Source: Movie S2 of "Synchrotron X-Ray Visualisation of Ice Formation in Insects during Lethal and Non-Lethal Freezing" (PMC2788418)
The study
The authors cool intact third-instar fly larvae in a chamber and film them with synchrotron phase-contrast x-rays as they freeze. They compare diapausing Chymomyza amoena, known from earlier work to survive internal ice, with non-diapausing C. amoena and Drosophila melanogaster, which do not.

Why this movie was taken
It is the example of a diapausing C. amoena larva freezing at a relatively high sub-zero temperature (freezing began at −2.4°C). The larva hangs from a thermocouple in air and is cooled at 0.5°C per min. Left: the x-ray image, a 2D projection through the whole body without stain or contrast agent; air-filled tracheae are visible, most soft tissues are not distinguishable. Right: a subtraction image, white where pixels changed from the previous frame. The dark object at the top left is unlabelled, probably the thermocouple. Captured at 3.3 Hz (about 0.3 s per frame), played at about 3× speed. No clock or scale bar in the frames; the anterior and posterior ends are not marked.

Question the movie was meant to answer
Where and when does ice form inside the larva, how does it progress, and do the body and its internal structures change?

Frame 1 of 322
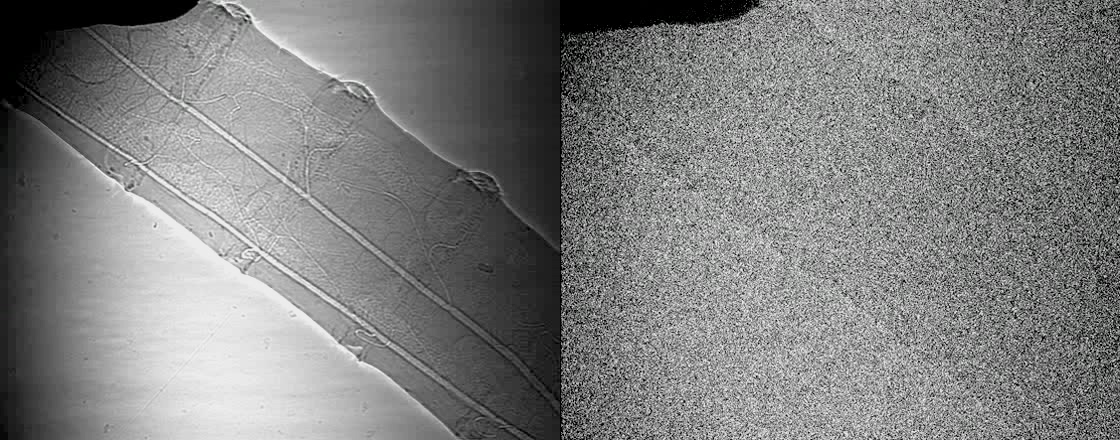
The animal is a diapausing *Chymomyza amoena* larva, a fluid-filled tube in which haemolymph bathes gut, muscle and fat body inside a flexible cuticle. Two air-filled tracheal trunks run the length of the body and send finer branches between the tissues to deliver oxygen by diffusion; because air refracts x-rays so differently from water, this network stands out while most soft organs merge into a faint granular background, possibly partly fat body. Paired folds along both flanks, probably segmental creeping welts, mark where the body wall bends during crawling.

The experiment asks how this body water turns to ice. Cooled below its melting point, body fluid can stay liquid until a nucleator starts a crystal, which then spreads and releases heat. In freeze-tolerant insects generally, ice that grows in the haemolymph concentrates the remaining solutes and draws water out of cells, so tissues must withstand both dehydration and mechanical distortion. Diapausing larvae of this species are known to survive internal ice.

For now the larva appears unfrozen: the trunks are smooth and continuous, the cuticle outline is intact, and no ice front crosses the tissue. The subtraction image shows only noise, alike over body and air, so the larva is neither crawling nor visibly freezing, though one frame cannot show whether its fluids are already supercooled.

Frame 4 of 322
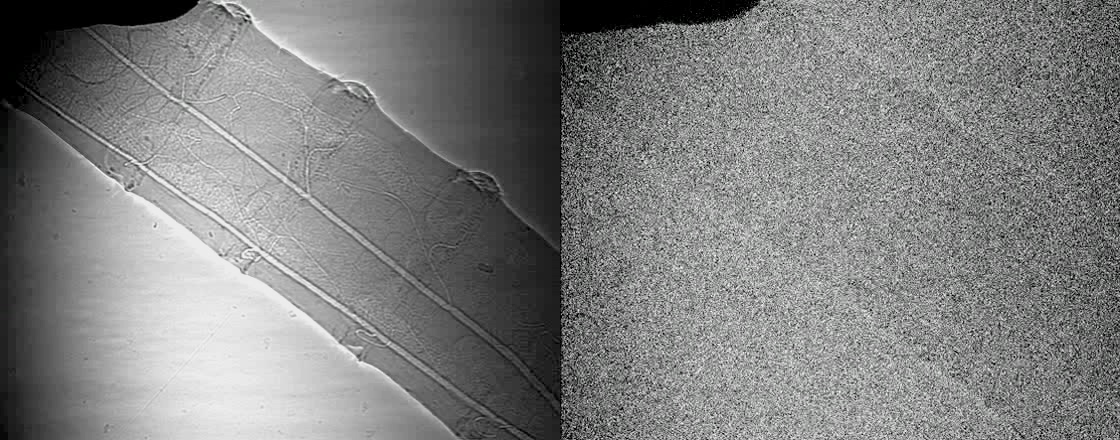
The larva's fluids still show no sign of freezing, but its whole body shifted very slightly, once, within about 0.3 s. Both cuticle edges, the flank folds, both tracheal trunks and some finer branches lit up together in the subtraction image, which was back to noise in the next frame. A displacement that had reversed at once should have lit up a second time, so the body probably settled in its new position.

Ice growth is an unlikely cause: a crystal spreading from a nucleation site should advance through the haemolymph over successive frames and leave altered texture, whereas here the tracheae and granular tissue look the same before and after. Nor did any segment visibly shorten or any trunk bend, as expected from a local muscle contraction. The hanging larva was probably nudged or slipped a little on its support, though a weak twitch beyond the field of view could also have shifted it.

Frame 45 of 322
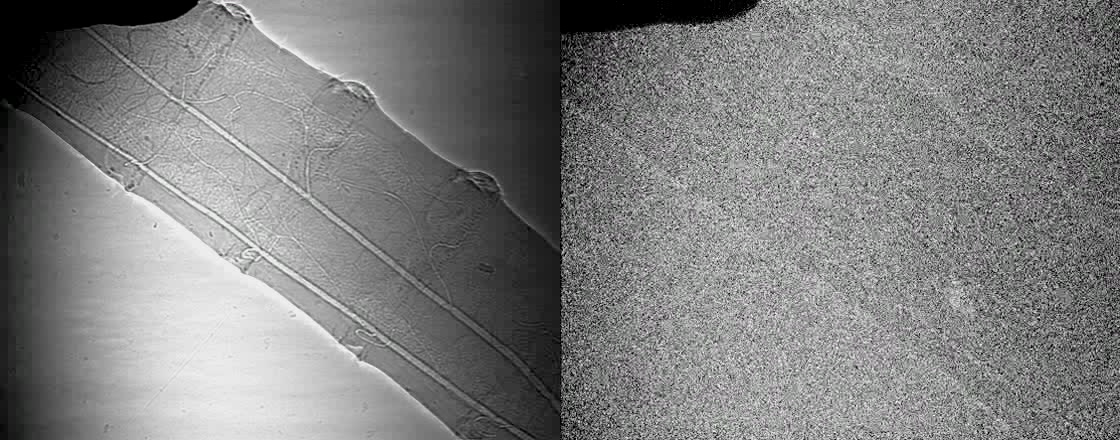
A change is now travelling through the larva along a hairpin path, and it is possibly the first ice. At about 7 s a band flickers between the trunks close to the thermocouple. From about 8 s a compact patch leaves that end and crosses the second tracheal trunk, which lies near the middle of the body. It then runs away from the thermocouple between that trunk and the opposite flank, at roughly 0.4 body widths per second. Near the dark inclusion it turns back across the second trunk, and it is now returning between the trunks. Cuticle and trunks stay still meanwhile, so whole-body movement cannot explain it.

The turn suggests a looped tube, probably the gut, although a haemolymph channel between organs could also bend. In freeze-tolerant insects generally, nucleators in the gut lumen typically start the ice (PMC9860888), so a crystal growing through gut contents would fit. Peristalsis could carry a similar patch. The x-ray view has not been redrawn since the patch set off, so lasting texture cannot be judged.

Faint whole-body outlines at about 2.5 s show that the earlier shift was not unique.

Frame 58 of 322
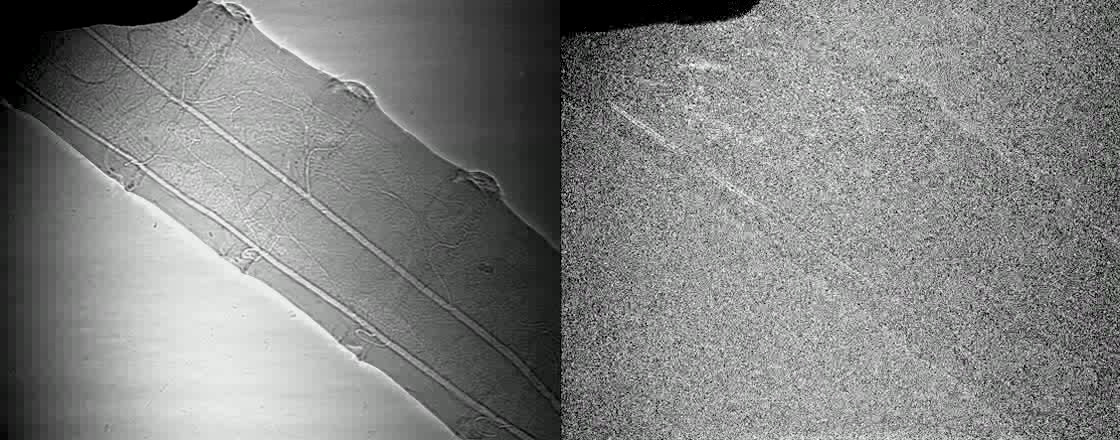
A change is now spreading through the larva's interior, and I lean towards ice. The travelling patch crosses back over the second tracheal trunk and runs along it toward the thermocouple end until about 15 s. Before it fades, a second spot appears ahead of it, beyond the second trunk, and grows within about a second to roughly a third of the body width. It then breaks into a patchy outline with elongated streaks that move on toward the thermocouple. Growth from a point with activity shifting outward suits crystals advancing through supercooled fluid, probably haemolymph once the ice has left the looped path. The nearer trunk, which lies close to one flank, then lights up along its length, so it is probably being nudged by the tissue or fluid around it.

The redrawn x-ray view shows that fine texture along the patch's outward and turning track has changed about 1.6 times as much as it did before the patch passed, while tissue to either side has not. Peristalsis could also rearrange gut contents, but it explains the broad outward spread less well. The tracheae stay continuous, and no coarsening is obvious by eye, so ice remains unproven.

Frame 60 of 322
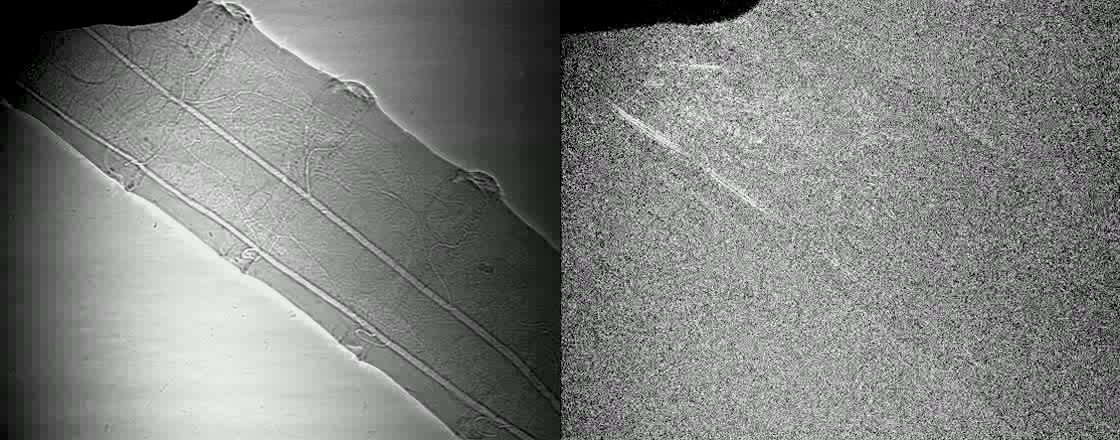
The nearer tracheal trunk is now being displaced within the body, which strengthens the case for ice growing beside it. In about 0.6 s, the change in both trunk walls intensifies and stays strong through consecutive frames, so the trunk is moving continuously rather than being nudged once. The movement is concentrated in the stretch toward the thermocouple end, alongside the patchy interior activity, while the adjacent cuticle barely registers. Slipping of the whole larva would move both together.

The interior activity also briefly extends past the second trunk toward the opposite flank, then weakens there. Ice spreading through haemolymph would probably do this, because water expands by about 9% on freezing and pushes fluid and flexible tracheae aside. A break in the trunk signal lies near a short cross-branch at the flank, which may tether it. Muscle contraction could also pull the trunk, but no segment visibly shortens. The trunks remain continuous, and coarsening of the tissue around them is not yet clear.

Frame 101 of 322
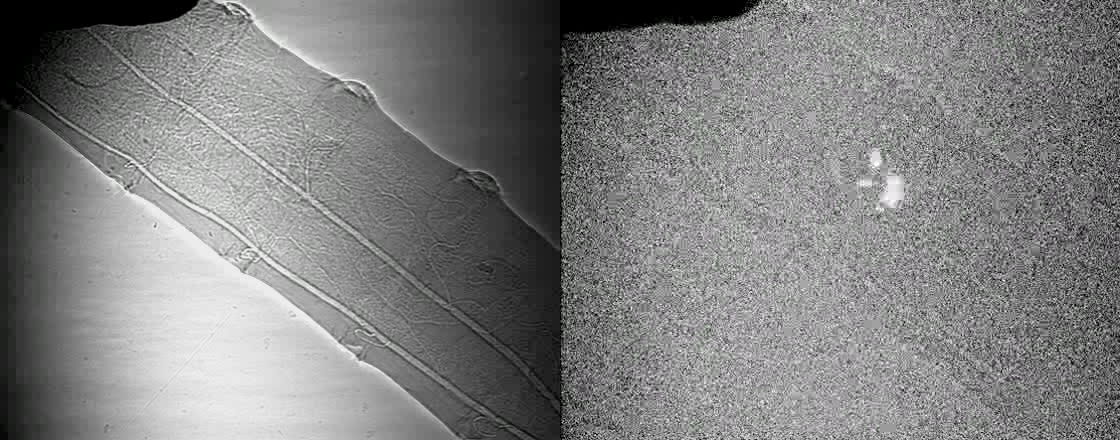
The larva now carries what looks like lasting ice in the part of its body toward the thermocouple. Over about 12 s its interior becomes progressively coarser there. The change is strongest beyond the second trunk, where the broad patch first spread and fine-scale contrast has risen by about two-thirds; tissue farther away stays smoother. Fine tracheae lose definition. A peristaltic wave should not leave lasting graininess, so growing crystals, with solute-rich fluid between them, probably produce it.

The nearer trunk fades in the subtraction image but ends up wavy, bowed toward its own flank by up to about 2% of the body width. Expanding ice probably pushes it between its anchoring branches. Its air column stays continuous. The body has also widened by about half a percent near the thermocouple.

Separate, brief flashes now appear mid-body and farther from the thermocouple. One clearly dims the x-ray image in a compact patch for about 0.3 s and then clears, which the first sweep did not do. Freezing fluid should leave a lasting change. An existing ice crystal that turns briefly to an angle where it diffracts the beam could dim it like this, though brief tissue movement is possible.

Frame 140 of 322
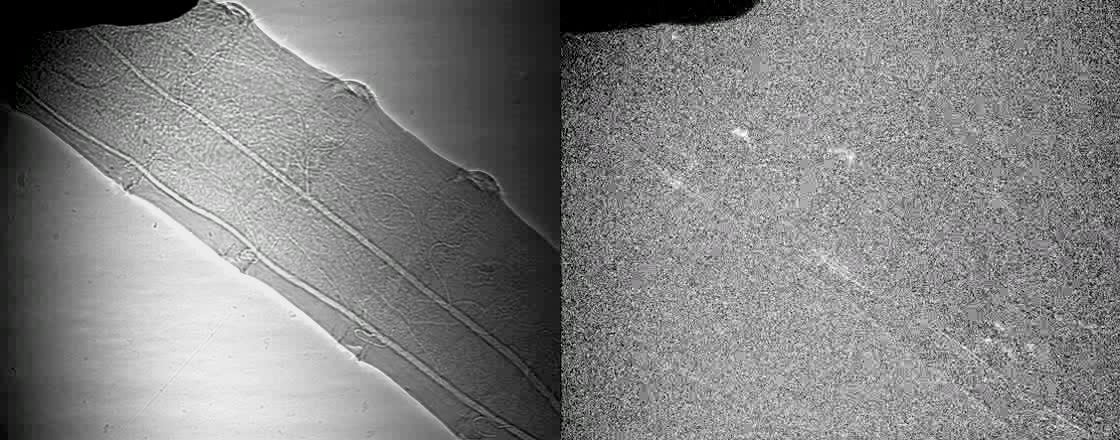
The larva appears to be freezing gradually, and its body is beginning to swell. Over about 12 s the bright mid-body burst gives way to smaller flashes, beside and beyond the second tracheal trunk, once near the thermocouple, then between the trunks progressively farther away. If these flashes come from crystals, ice already reaches those places, although displaced fluid or tissue remains possible. The interior now looks somewhat coarser mid-body, and fine tracheae and the dark inclusion are less distinct, which favours ice.

The slow pace makes physical sense: freezing releases latent heat, which probably warms the remaining fluid towards its melting point, and excluded solutes lower that point further. Additional ice must then wait for heat to leave the body.

The two flanks have moved apart by about 1% of the body width near the thermocouple and about half that elsewhere. They move in opposite directions, so this is not drift; water expanding as it freezes would do it, though flattening of the body could contribute. Stretches of the nearer trunk farther from the thermocouple also shift while the adjacent cuticle hardly registers, so they too are being pushed locally. Both air columns remain continuous.

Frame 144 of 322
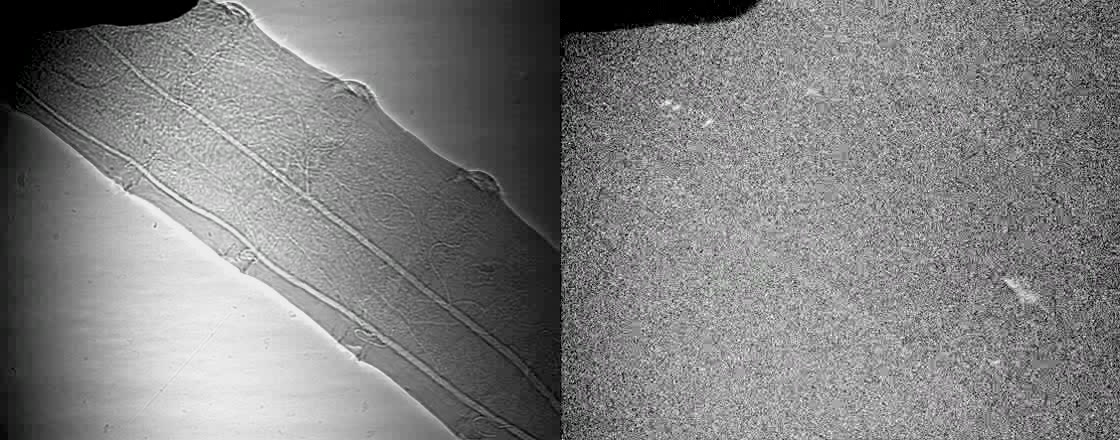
Ice probably now lies beyond the second tracheal trunk in the part of the body away from the thermocouple. Within about 1.2 s, flashes there shift from small spots between the trunks to two patches nearer the opposite flank, then to a streak beside the second trunk that broadens and brightens. A change that appears and clears registers twice in the subtraction image, so each patch may have existed for only about 0.3 s.

Separate places light up in turn rather than along one smooth front, perhaps because fat body, gut and tracheae divide the haemolymph into narrow channels in which crystals shift independently. The streak lies parallel to the trunk, so a crystal may occupy such a channel, though a tugged fine trachea or squeezed fluid would look similar.

The nearer trunk keeps shifting in two stretches, then almost stops, while its adjacent cuticle barely registers there, so it is still being pushed locally from inside. Small spots persist in the coarse region, where ice is probably still growing or rearranging. The x-ray view is scarcely redrawn in this span, so it cannot show whether texture changed.

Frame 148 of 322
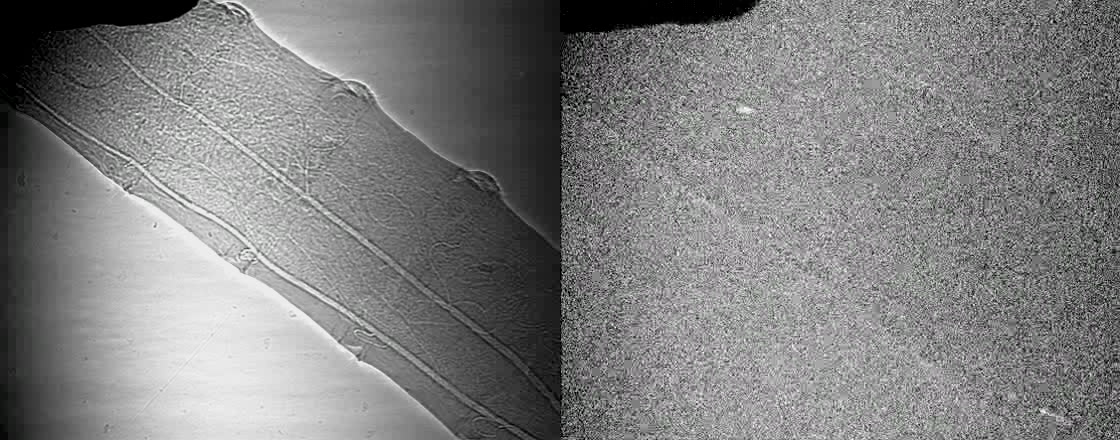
The larva's ice has thickened, and the body has widened further. The redrawn x-ray view is clearly coarser than it was when the coarse region was first plain about 14 s ago: fine-scale contrast has risen by about a quarter mid-body beyond the second trunk and by about a tenth near the thermocouple and farther along. The body is now about 1.5% wider than at the start near the thermocouple, but only about 0.5% wider elsewhere. The mid-body stretch of the nearer trunk has bowed further toward its flank. Growing ice probably drives all three changes.

Flashes meanwhile move to a narrow tract close to the nearer trunk, farthest from the thermocouple, where a small signal brightens into a compact patch by the last two frames. Others behave independently: a spot nearer the opposite flank lasts about 0.6 s, and a brief, steep streak near the second trunk may be a tugged fine trachea. Small spots continue in the coarse region. These flashes probably mark crystals being shifted as ice grows around them.

Midway, the nearer trunk and parts of both flanks register faintly together, as slow swelling or a slight shift would produce. Both air columns remain continuous.

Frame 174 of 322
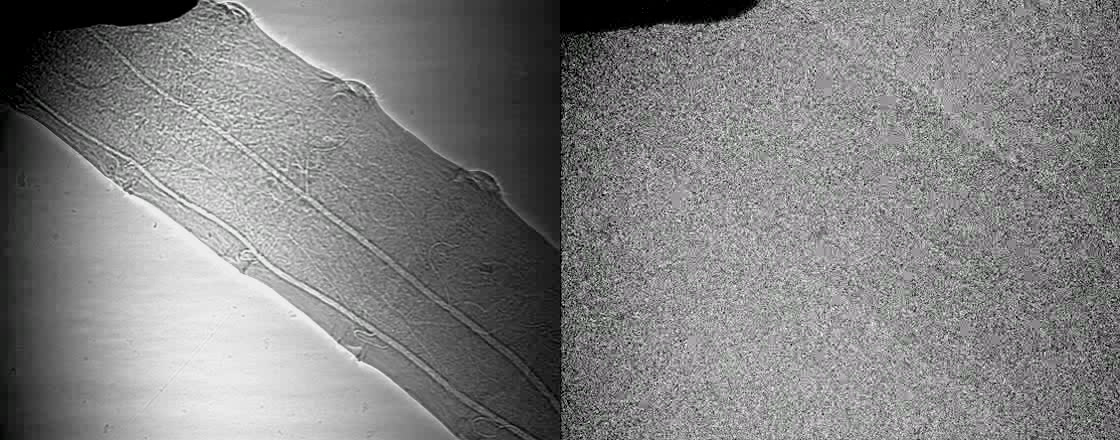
The larva keeps swelling while flashes appear in many places, so ice does not advance one way only. Over about 8 s, flashes far from the thermocouple, around the second trunk and between the trunks, are joined by a cluster mid-body next to a fine branching trachea. Larger patches then flare nearer the thermocouple, one against the second trunk and others between it and the opposite flank, one of them close to the cuticle. The x-ray view is redrawn during that burst and is about 2% darker under the patches, as a crystal diffracting the beam would make it. So ice probably already threads these places; squeezed fluid could flash too, but should not dim the image evenly.

The body is now about 1.6% wider than at the start near the thermocouple and about 0.8% wider elsewhere. The widening is slowing near the thermocouple while it gathers pace farther along, which suggests that bulk freezing is moving that way. By the end the bursts are gone, and faint traces along the opposite flank fit its slow outward movement. Texture has hardly coarsened since the last redrawn view, and both air columns stay continuous.

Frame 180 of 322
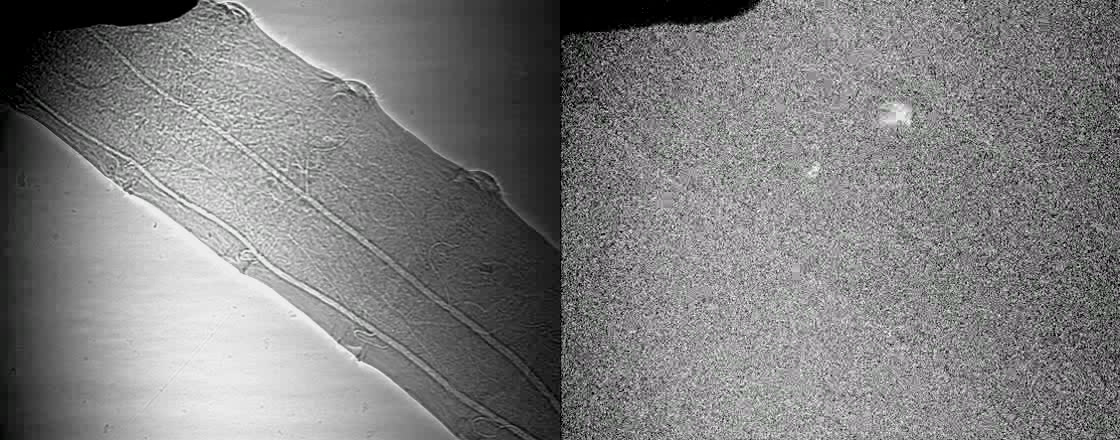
The lull has ended, and the larva's ice is active again within about 0.3 s in separate places. Two sites light up first, both beside the second tracheal trunk: one mid-body, and a brighter one far from the thermocouple that lasts only about 0.6 s. A faint spot then appears for two frames at the nearer trunk, and a stronger patch arises near the opposite flank. In the last frame that flank activity grows and lies closer to the thermocouple.

The mid-body site comes and goes for about 1.5 s, creeping only slightly. A crystal held in a confined space and nudged repeatedly, by growing ice around it or by thermal strain, would probably behave like this; liquid freezing in small steps or fluid being squeezed could look similar.

The bursts do not follow one front, so they look like local adjustments within ice that already reaches much of the body. The x-ray view is not redrawn in this span, so it cannot show whether any of them left new texture or moved the cuticle. In the subtraction image neither trunk shifts along its length.

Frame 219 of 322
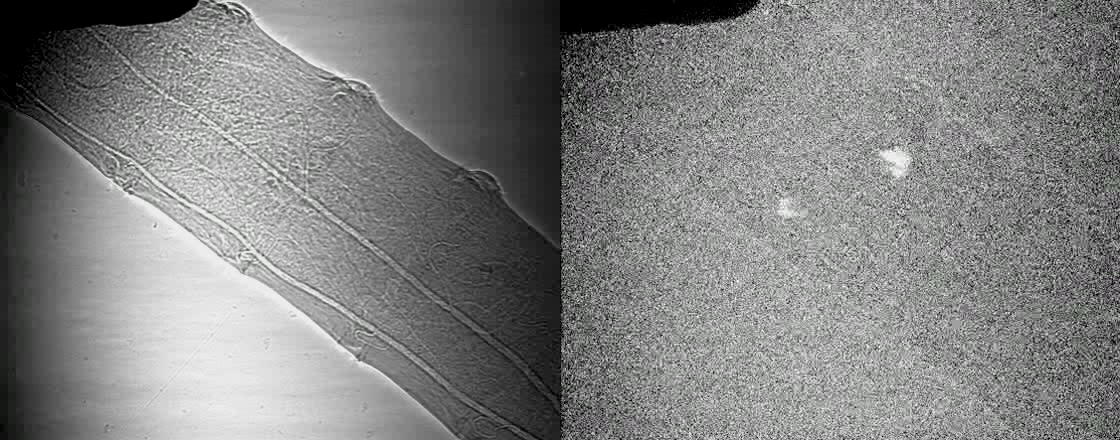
The larva's ice is flickering throughout the visible body rather than behind an advancing front. Over about 12 s, a large patch far along between the trunks jumps farther from the thermocouple, activity almost stops about 4 s in, then sites light up from the coarse region near the thermocouple to the far end. Such uncoordinated bursts fit poorly with a gut wave. One site at the second trunk, far from the thermocouple, flashes twice about 5 s apart in exactly the same place and had already flashed earlier. A fixed crystal that repeatedly turns into a diffracting angle would probably do this, though stepwise freezing of one pocket is possible. By the end, one patch lies beyond the second trunk, and another has moved off the nearer trunk to lie between the trunks.

The x-ray views show the steadier process. The body has kept widening, to about 1.8% near the thermocouple and about 1.5% mid-body, where the gain is now faster. The tissue has coarsened by a further 5 to 10% since about frame 145. So freezing is probably still filling the middle and far parts. Both air columns stay continuous and the cuticle stretches without visible damage.

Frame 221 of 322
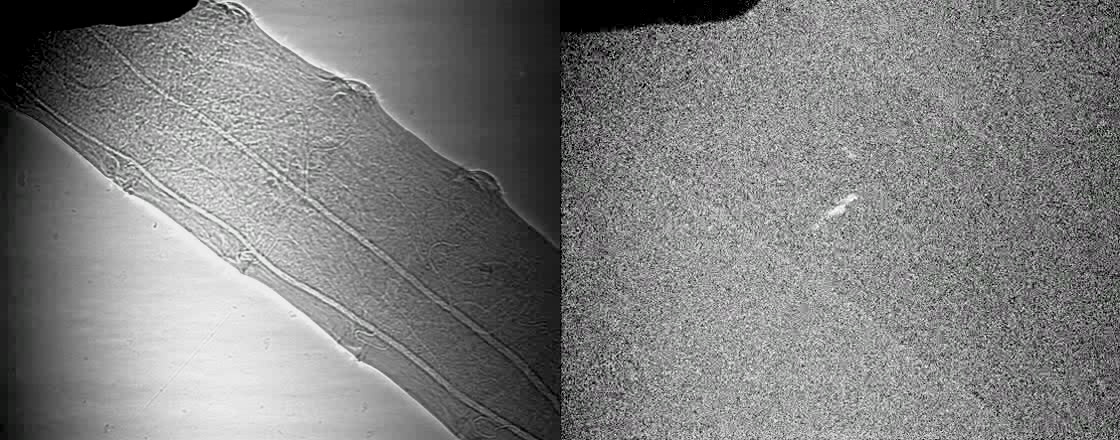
The larva's flickering now crosses mid-body instead of following the long axis. Within 0.6 s the large patch beyond the second tracheal trunk disappears, while the one between the trunks shrinks and then goes out. A small spot arises at the second trunk, and by the next frame a streak runs from about there obliquely towards the nearer trunk, roughly at right angles to both.

The streak is probably a plate or needle of ice lying crosswise, perhaps between folds of gut or lobes of fat body, that has briefly come into a diffracting position; it dims the x-ray image slightly, as earlier flashes did. A crystal shooting along a still-liquid gap would also appear this quickly. A fine tracheal cross-branch tugged by neighbouring ice, or fluid squeezed along the gap, could give a similar line.

Another faint spot beyond the second trunk may be a separate crystal. The x-ray view is not fully redrawn here, so neither new texture nor slow swelling can be judged over this short span, and no trunk shifts along its length.

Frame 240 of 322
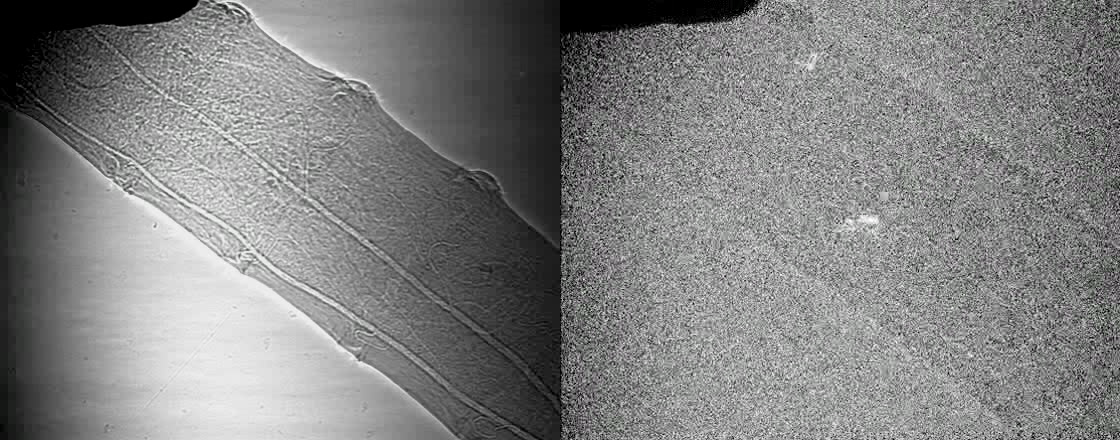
The larva's ice keeps stirring in scattered places, returning to neighbouring sites rather than finishing with each one. The crosswise streak is gone about 1 s later, when the interior is almost quiet. Activity then resumes in scattered spots, strongest just inside the opposite flank. Next, a compact patch flares between the trunks near one end of the old streak, and by the current frame another lies near its other end, toward the second trunk. A site beyond that trunk, toward the thermocouple, also changes twice about 2 s apart.

The patch between the trunks dims the x-ray image for about 0.3 s and then clears, so it left no step of the kind that a pocket freezing once and for all should leave. More probably, crystals already in place are nudged as ice grows around them; salty fluid freezing a little at a time could supply the push. One brief, bright patch at the second trunk, at the far end of the visible body, and another beyond that trunk suggest that ice reaches there too.

The x-ray view is not redrawn as a whole in this span, so slow coarsening or swelling cannot be judged.

